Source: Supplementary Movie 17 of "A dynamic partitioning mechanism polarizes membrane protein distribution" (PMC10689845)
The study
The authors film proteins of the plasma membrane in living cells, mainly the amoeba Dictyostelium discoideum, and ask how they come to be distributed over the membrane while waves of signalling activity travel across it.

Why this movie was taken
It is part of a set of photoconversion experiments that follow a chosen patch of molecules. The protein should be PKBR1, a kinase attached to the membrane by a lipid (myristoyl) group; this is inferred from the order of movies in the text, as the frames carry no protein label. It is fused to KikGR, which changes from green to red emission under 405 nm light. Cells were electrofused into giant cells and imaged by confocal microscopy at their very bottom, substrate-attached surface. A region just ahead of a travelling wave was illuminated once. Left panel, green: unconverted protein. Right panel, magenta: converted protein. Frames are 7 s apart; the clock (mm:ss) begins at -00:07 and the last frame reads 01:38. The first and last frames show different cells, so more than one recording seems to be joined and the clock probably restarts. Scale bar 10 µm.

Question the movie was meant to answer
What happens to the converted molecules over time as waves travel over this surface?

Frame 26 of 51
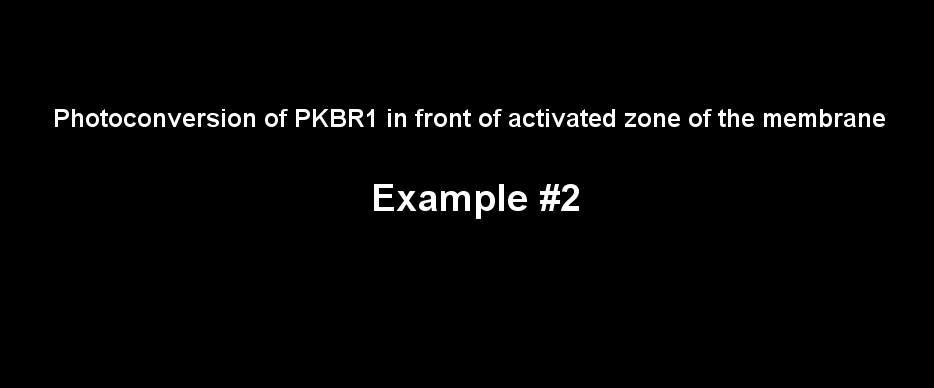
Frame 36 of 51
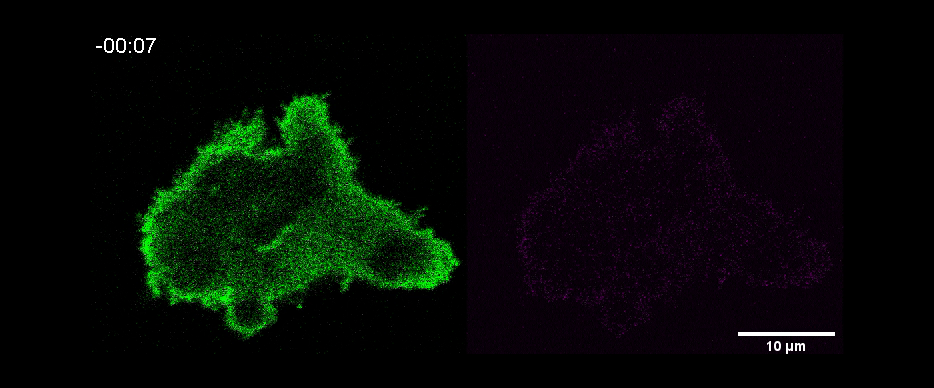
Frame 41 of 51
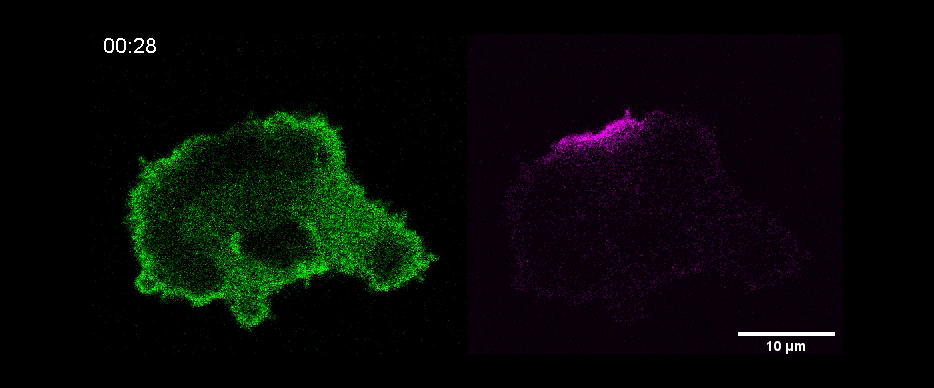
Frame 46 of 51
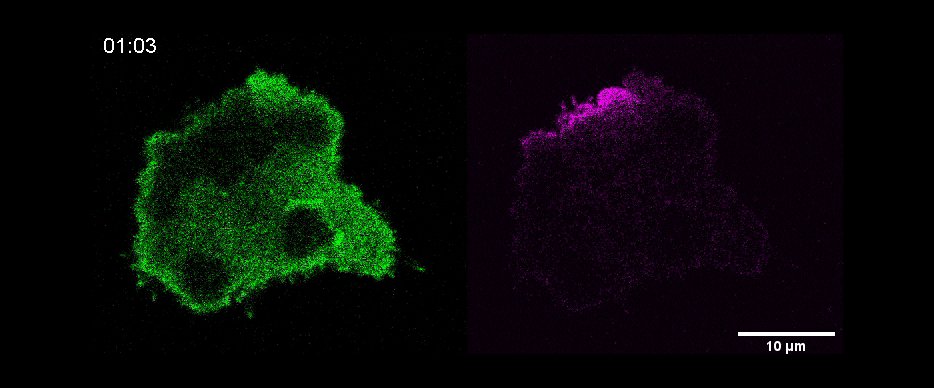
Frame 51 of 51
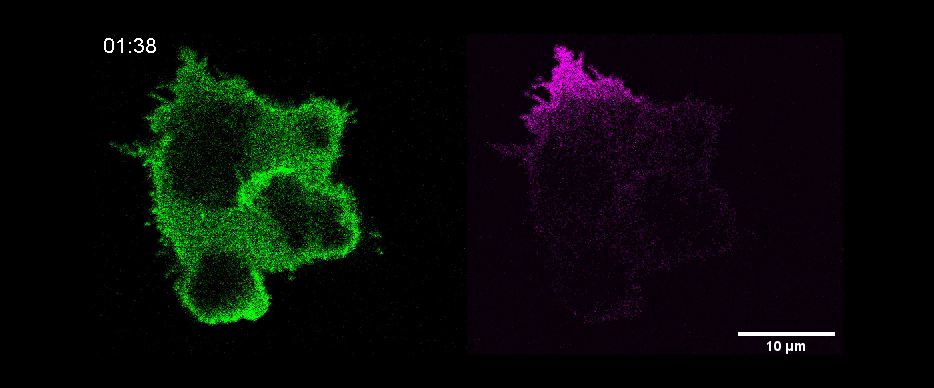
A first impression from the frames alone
The centre of the large zone may refill too fast for lateral diffusion alone. Seen: unconverted PKBR1 returns to the middle of a zone many micrometres wide within roughly 20-45 s, while remnants of the zone persist beside the marked margin and at the lower left. Inference: with the notes' rough D near 0.1 µm²/s, diffusion covers only about 2.5 µm in 30 s, whereas parts of the refilled centre look about 5 µm from the earlier rich border. The right-lobe zone, roughly 4 µm wide, refills within about 14 s, which that D allows. So small zones fit lateral refill, but the large one may need faster diffusion in recovering membrane, advection, an unmarked cytosolic or dorsal pool, or membrane settling back onto the glass. This limits the lateral-only reading of the movie.

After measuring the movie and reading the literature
How a pale membrane zone refills stays unsettled
A membrane kinase returns to a large emptied patch on an amoeba's underside within about 50 seconds; the diffusion speed used to call this too fast was three to four times too low, yet in a second movie sideways diffusion still fits the refill worse than local supply, so the route is not settled.

When a wave of activation crosses the underside of a Dictyostelium cell, the membrane kinase PKBR1 leaves the active zone and later returns. The first reader judged the return in cell 2 too fast for sideways diffusion.

First, what counts against a diffusion-only answer. In Movie 1, three large zones of one giant cell refill. A local source of 0.01-0.02/s fitted better than lateral diffusion at 0.4 µm²/s in 6 of 6 disc tests, and synthetic controls show the method tells them apart. Letting membrane affinity follow the separately imaged PIP3 did not reverse this, again 6 of 6. That cell also spreads from 1318 to 1964 µm², so PKBR1 does reach the imaged surface from elsewhere; but neighbouring cells brighten by about a quarter, so part of the source term is display or focus.

In cell 2 the return is real: the zone's mean doubles from 28.5 to 58.5 in 49 s. The description needs correcting. The geometric centre was never the emptiest part and stays near 45 until 49 s, with the neck above 100. The strong refill is on the right, behind a front moving inward at about 0.19 µm/s. Refilled pixels lie a median of 1.6-1.7 µm and at most 4.5 µm from rich membrane. Yet gain does not depend on that distance.

The reader's argument used 0.1 µm²/s. The paper's single-molecule values are 0.48-0.54 for most molecules, so the arithmetic fails. In this one cell, 2 of 3 lines prefer 0.57 and 0.79 with little or no source; the third prefers a source. In 3 of 3 two-dimensional domains diffusion beats a source, narrowly, and at best values of 0.1-0.3. At 0.3-0.4 it gives 53-97% of the gain depending on the affinity assumed, the top figure being circular. The marked patch in cell 1 spreads at an apparent 0.1-0.2.

Seen: the rise, the front, the distances. Untested: the cause. Tail retraction of 4.5 µm and membrane coming from the side or dorsal surface are ordinary helpers. Rapid cytosolic exchange is disfavoured, since converted PKBR1 falls only about 20% in 70 s in 14 cells.

The paper shows this cell in Supplementary Fig. 10a without measuring refill. PMC5636814 already reports fast lipid diffusion and membrane flow in this organism. The reader's number was wrong, but the caution about a lateral-only reading stands as an open question. A membrane dye and FRAP in recovering membrane would decide it.

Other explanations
1. Off-plane supply: dorsal or side membrane moving under the cell, or slow exchange. About 35% as a major part. For: 6 of 6 Movie 1 tests. The whole Movie 1 cell grows 1318 to 1964 µm² at roughly constant gain-corrected mean, so PKBR1 must arrive from outside the imaged surface. In cell 2 total ventral green rises 11% (f38-f45), about the zone's own gain. Mean single-molecule lifetime 43 s. Against: other cells in Movie 1 brighten 95 to 121 while background falls, so a display or focus change inflates source terms, though it cannot make 13 to 89. Cell 2's total fell 16% at f36-f37. For cytosolic exchange specifically: 0.01-0.02/s would remove 50-75% of converted PKBR1 in 70 s, whereas Fig. 4e (14 cells) shows about 20% lost; lifetimes rest on 5 s curves.
2. Advection by tail retraction: about 50% as helper, 10% as main cause. For: tip retracts 4.5 µm and neck brightens 67 to 114. Against: right margin at y150-190 hardly moves; tail loses about 0.1 million against 0.43 million gained by the body.
3. Settling on the glass or focus: about 10%. Against: cAR1 looks near uniform over PIP3 zones, by eye, 1 movie. No contact marker.
4. Supply from the marked patch: not seen on the right; red over background tracks green as in the neck, 7/104 and 7/114.

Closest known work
Nearest: PMC10689845 (source, opened). Same cell and protein, measured D, lateral-only model. Differs: follows converted molecules; no measurement of how unconverted PKBR1 refills a zone. What is left as new is only that comparison, which is inconclusive.
PMC5636814 (opened): Dictyostelium lipid FRAP closes from the edge, D 0.78 µm²/s; ventral and dorsal membrane flow rearward. Makes both fast diffusion and membrane flow ordinary. Differs: lipid dye, no waves.
PMC10022678 (opened, one passage): transmembrane diffusion in Dictyostelium. Differs: no lipid anchor, no refill.
PMC3199247, PMC2851664: abstracts only.

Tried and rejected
My first version claimed that diffusion sufficed; narrowed after checks. Final-frame affinity model: circular, kept as a bound. Mass balance in cell 2: total swings 16%. Red/green as a test of a hidden pool: uninformative, neck and hidden pools are both unmarked. First red ROIs ignored a 92-px panel offset, redone. A search for more refill zones in cell 1 and Movie 18 returned no output, so these remain untested. Movie 15 was first mislabelled Movie 16/PTEN; it is CynA.

